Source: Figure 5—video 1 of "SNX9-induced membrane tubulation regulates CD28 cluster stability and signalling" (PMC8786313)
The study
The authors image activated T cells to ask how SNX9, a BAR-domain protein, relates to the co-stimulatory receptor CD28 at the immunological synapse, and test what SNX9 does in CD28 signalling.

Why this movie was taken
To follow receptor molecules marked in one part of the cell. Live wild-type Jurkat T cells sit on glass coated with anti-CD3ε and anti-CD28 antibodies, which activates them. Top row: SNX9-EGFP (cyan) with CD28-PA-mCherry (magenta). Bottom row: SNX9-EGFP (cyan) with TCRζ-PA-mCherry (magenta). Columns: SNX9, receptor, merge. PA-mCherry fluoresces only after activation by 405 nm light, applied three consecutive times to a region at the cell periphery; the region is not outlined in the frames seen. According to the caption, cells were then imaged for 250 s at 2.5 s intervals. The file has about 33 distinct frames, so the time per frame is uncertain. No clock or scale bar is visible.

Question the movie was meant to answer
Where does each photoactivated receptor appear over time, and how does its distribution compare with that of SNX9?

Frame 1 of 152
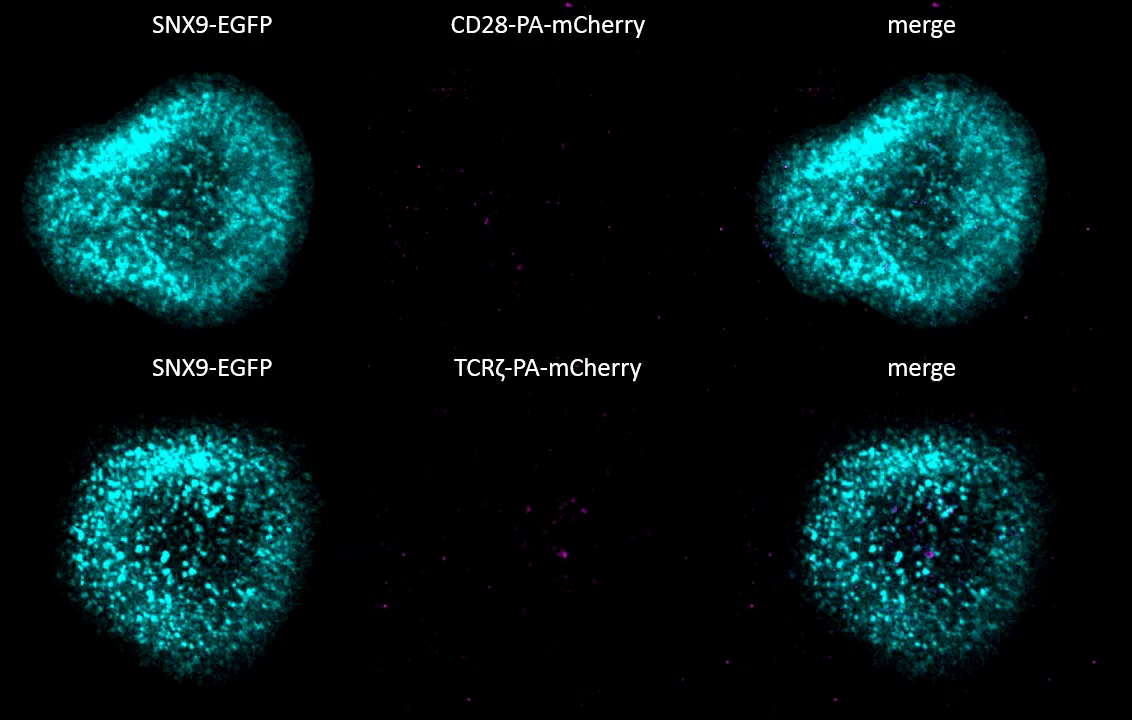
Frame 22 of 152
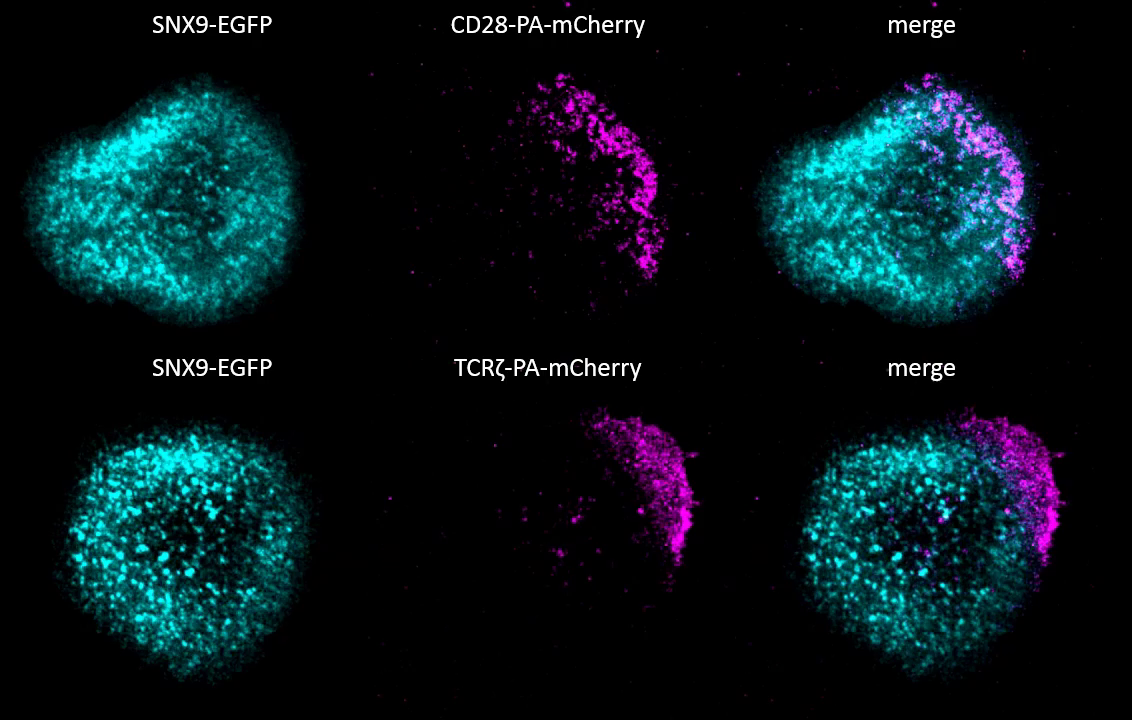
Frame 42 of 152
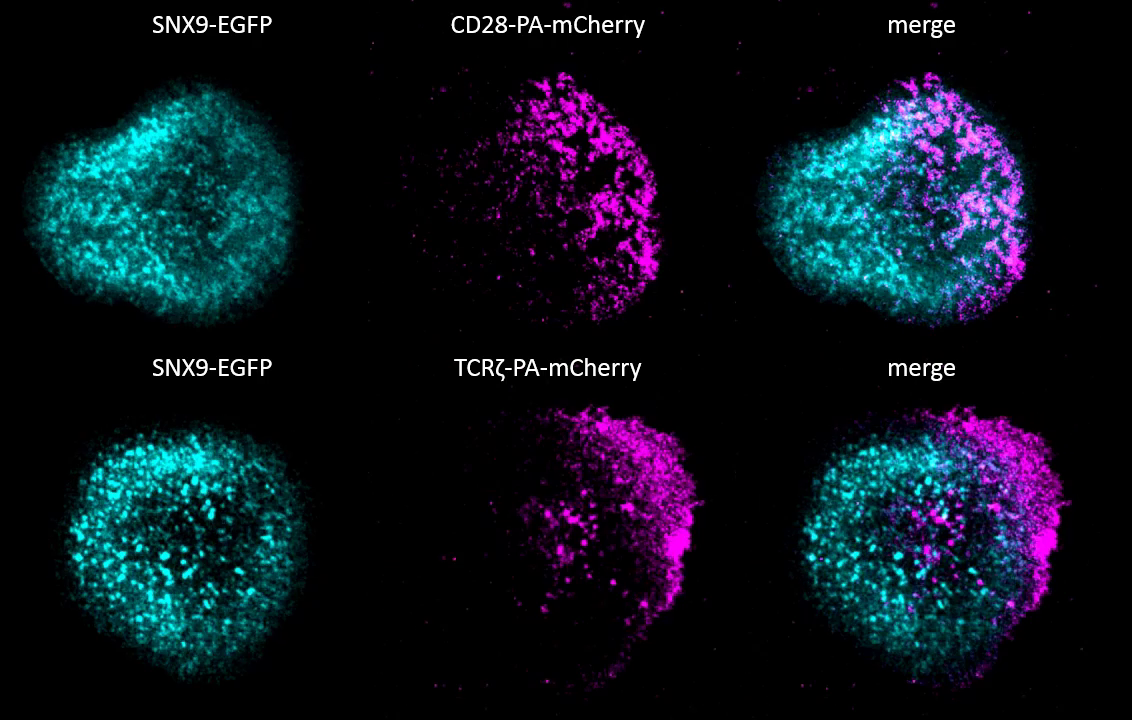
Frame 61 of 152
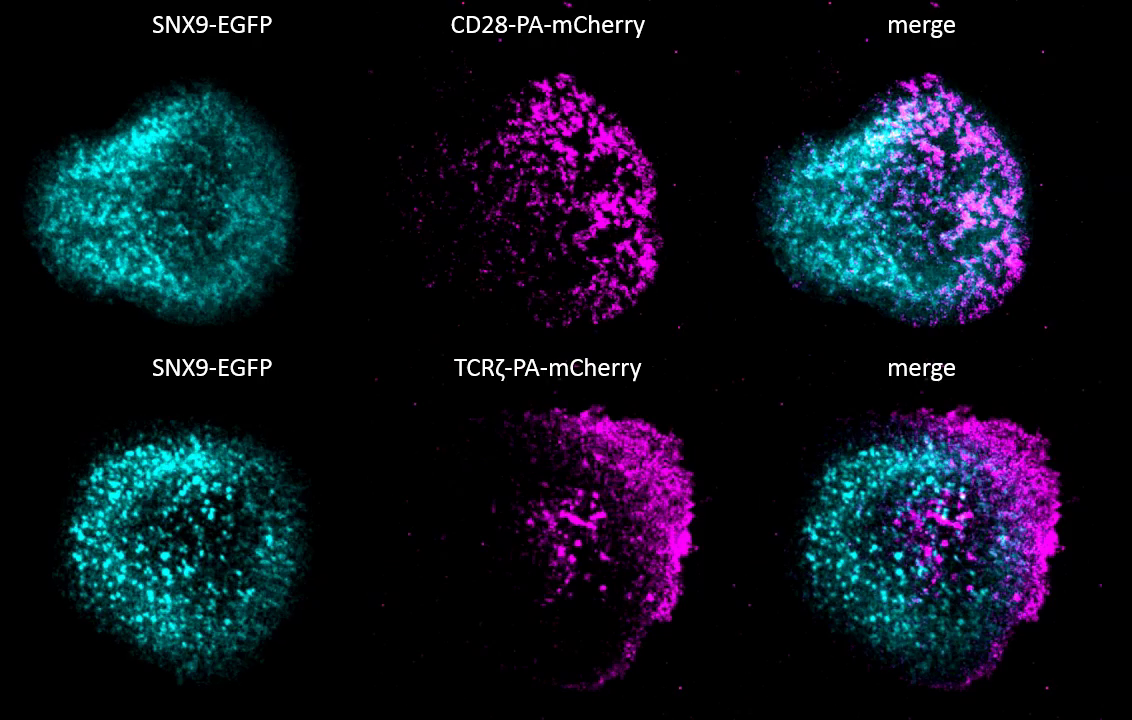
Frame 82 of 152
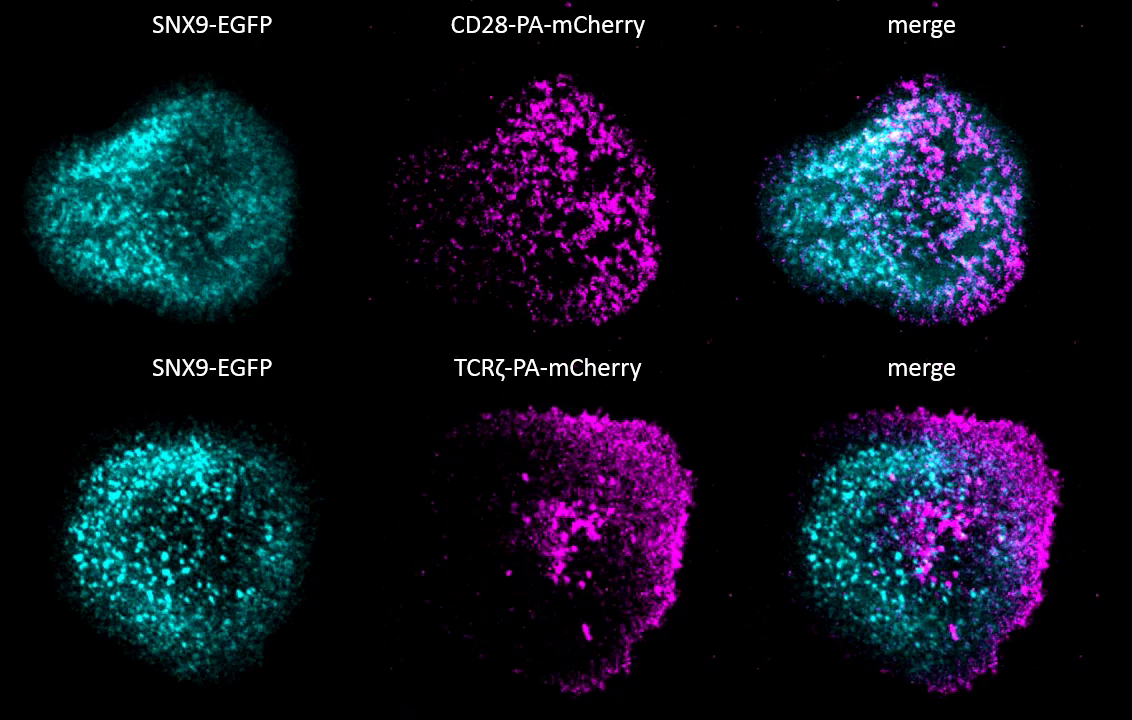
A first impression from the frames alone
The central TCRζ pool brightens after the marginal cohort, not together with it. Seen: at frame 22 the marginal crescent is already bright, but the centre shows only a few specks, much as before activation. By frames 33-42 the centre fills with bright puncta, and by 54-62 it holds larger, partly branched spots. Inference: stray 405 nm light on a pre-existing endosomal pool should light the centre with the first exposure, roughly in proportion to the margin. A lag of about one exposure fits receptor taken up at the edge and delivered inward better, and so strengthens the endocytic reading in the earlier notes. Other work on similarly labelled Jurkat cells reports vesicular TCRζ within 20 s. Caveat: dim central labelling at the first exposure could fall below the display threshold.

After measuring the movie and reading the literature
T-cell receptor lights up edge first, then centre
In the one T cell shown, lighting up receptors at one edge makes the edge glow at once while the centre fills with bright spots over the next four images, as the paper's own figure shows; this fits inward delivery but cannot prove uptake, or rule out a weak glow in the centre hidden by the display.

The tests that would settle this finding (raw data, a single pulse, a fixed cell, blocked uptake) cannot be run on this video, and the one substitute went against a firm claim. If about 40 grey levels are hidden by the black level, equal doses of stray light on a central pool reproduce the delay almost exactly. The delay therefore does not by itself exclude stray light, as the first reader hoped.

What is seen, in 1 of 1 TCRζ cell and 15 distinct images, is clear. The edge lights up first: at the first image it stands at 84% of its frame-62 level while the centre stands at 3%. The centre then reaches 18, 43, 69 and 100%. The first central rise is small but real. Saturation is too rare to matter.

Inward delivery remains the better reading, at 0.65. The centre gains a further 25% (11 to 39%) after total label flattens, and SNX9-EGFP loss suggests little direct light there: 8% against 35% in the crescent and 5% on the far side. Against this, other distant contact area also gains late (56%), and the centre shows no clean inward front: its far third is last, but its near third does not lead. Pixels lit before activation gave mixed answers, almost no first step by one selection and half a step by another. CD28 and SNX9 also reach distant zones late, so delay does not single out endocytosis.

Uptake from the surface during the movie gets 0.40. It is untested here. Vesicles already in the light column could be marked and carried inward, since 405 nm light labels receptor above and below focus. Figure 1 shows a central TCRζ vesicle pool, which helps the stray-light rival (0.30). Surface TCR falls over minutes in the paper's flow assay.

The sequence is already published. Figure 5C shows what looks like this cell with a crescent at 10 s and a full centre at 45 s, and the text describes spreading and then quick uptake. The nearest earlier paper, PMC5913236, reports vesicles within 20 s and a steady rise with repeated pulses. What is left is a time curve for one cell. Timing is uncertain: caption and Methods differ, and EGFP loss suggests five light pulses, not three (inference). The observation is confirmed, its interpretation only partly supported, and its interest low.

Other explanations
1. Stray 405 nm light on a pre-existing central pool, first dose hidden by the black level: 0.30. For: with an offset of about 40 grey levels, equal doses predict 0.03, 0.20, 0.44, 0.71, 1 against 0.03, 0.18, 0.43, 0.69, 1 observed (rms 0.015); with doses following total label an offset of 80 still fits (rms 0.023). Figure 1C and F show a real central TCRζ pool of vesicles above the contact. The margin may be used up by its first pulse while weak stray light adds evenly, so equal fractions are not a strict test. Against: pixels lit in both pre-activation images go 39, 41, 43, 78, 103, 144, 186 (173 px), almost no first step; but selecting on frame 12 gives 17 (frame 1), 30 (frame 22), 55, 71, 109, 150, a first rise of half an equal step. Mixed result. The late central rise and low EGFP loss argue against it.

2. Vesicles already in the light column above the crescent are marked and move inward: 0.13. For: one-photon 405 nm light marks receptor above and below focus (PMC6763463, PS-CFP2). Against: nothing measured here.

3. Surface clusters flow inward: 0.12. For: such flow is established knowledge. Against: no steady inward front. Membrane and vesicle are not separated here.

4. Focus drift, saturation or display effects other than rival 1: 0.05. Against: SNX9 image-to-image correlation 0.945-0.968 and few clipped pixels.

The uptake reading itself has 0.40.

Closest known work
Nearest: PMC5913236 (Compeer 2018, opened in passages). Same: TCRζ-PA-mCherry, Jurkat cells, activating glass, 405 nm at the membrane; most label in vesicles within 20 s; pulses every 8 s steadily raise vesicle number; vesicles counted in and out of a central endosomal region. Differs: counts vesicles rather than central intensity against the margin.

PMC8786313 (source, opened): Fig 5C shows the sequence; lacks the time curve.

PMC6763463 (Redpath 2019, opened in passages): TCRζ-PA-mCherry marked for five frames at 2.5 s, reaching Rab5 endosomes within seconds; also shows out-of-focus 405 nm labelling with PS-CFP2. Differs: measures sorting into Rab compartments.

PMC9963302: search result only, not opened.

Left as new: only the per-image centre-against-margin numbers for one cell.

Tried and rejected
Saturation as cause: rejected. Disc placement: the lag is unchanged, the late rise varies 9 to 31%. Focus shift: SNX9 pattern stable.
Lag as a TCRζ-specific sign: rejected. CD28 at 80-110 px goes 0.5, 0.9, 1.9, 5.6, 12, 19 (frames 12-62) and distant SNX9 label goes 0.3, 9, 17, 27 over its first images.
Lag as proof against stray light: rejected, since a hidden offset of 40 to 80 grey levels reproduces the curve.
Late rise as special to the centre: rejected. Other contact area 60-110 px from the crescent rises 56% over the same images.
Simple inward front across the centre: not found.
Strict 2.5 s timing: unsafe.

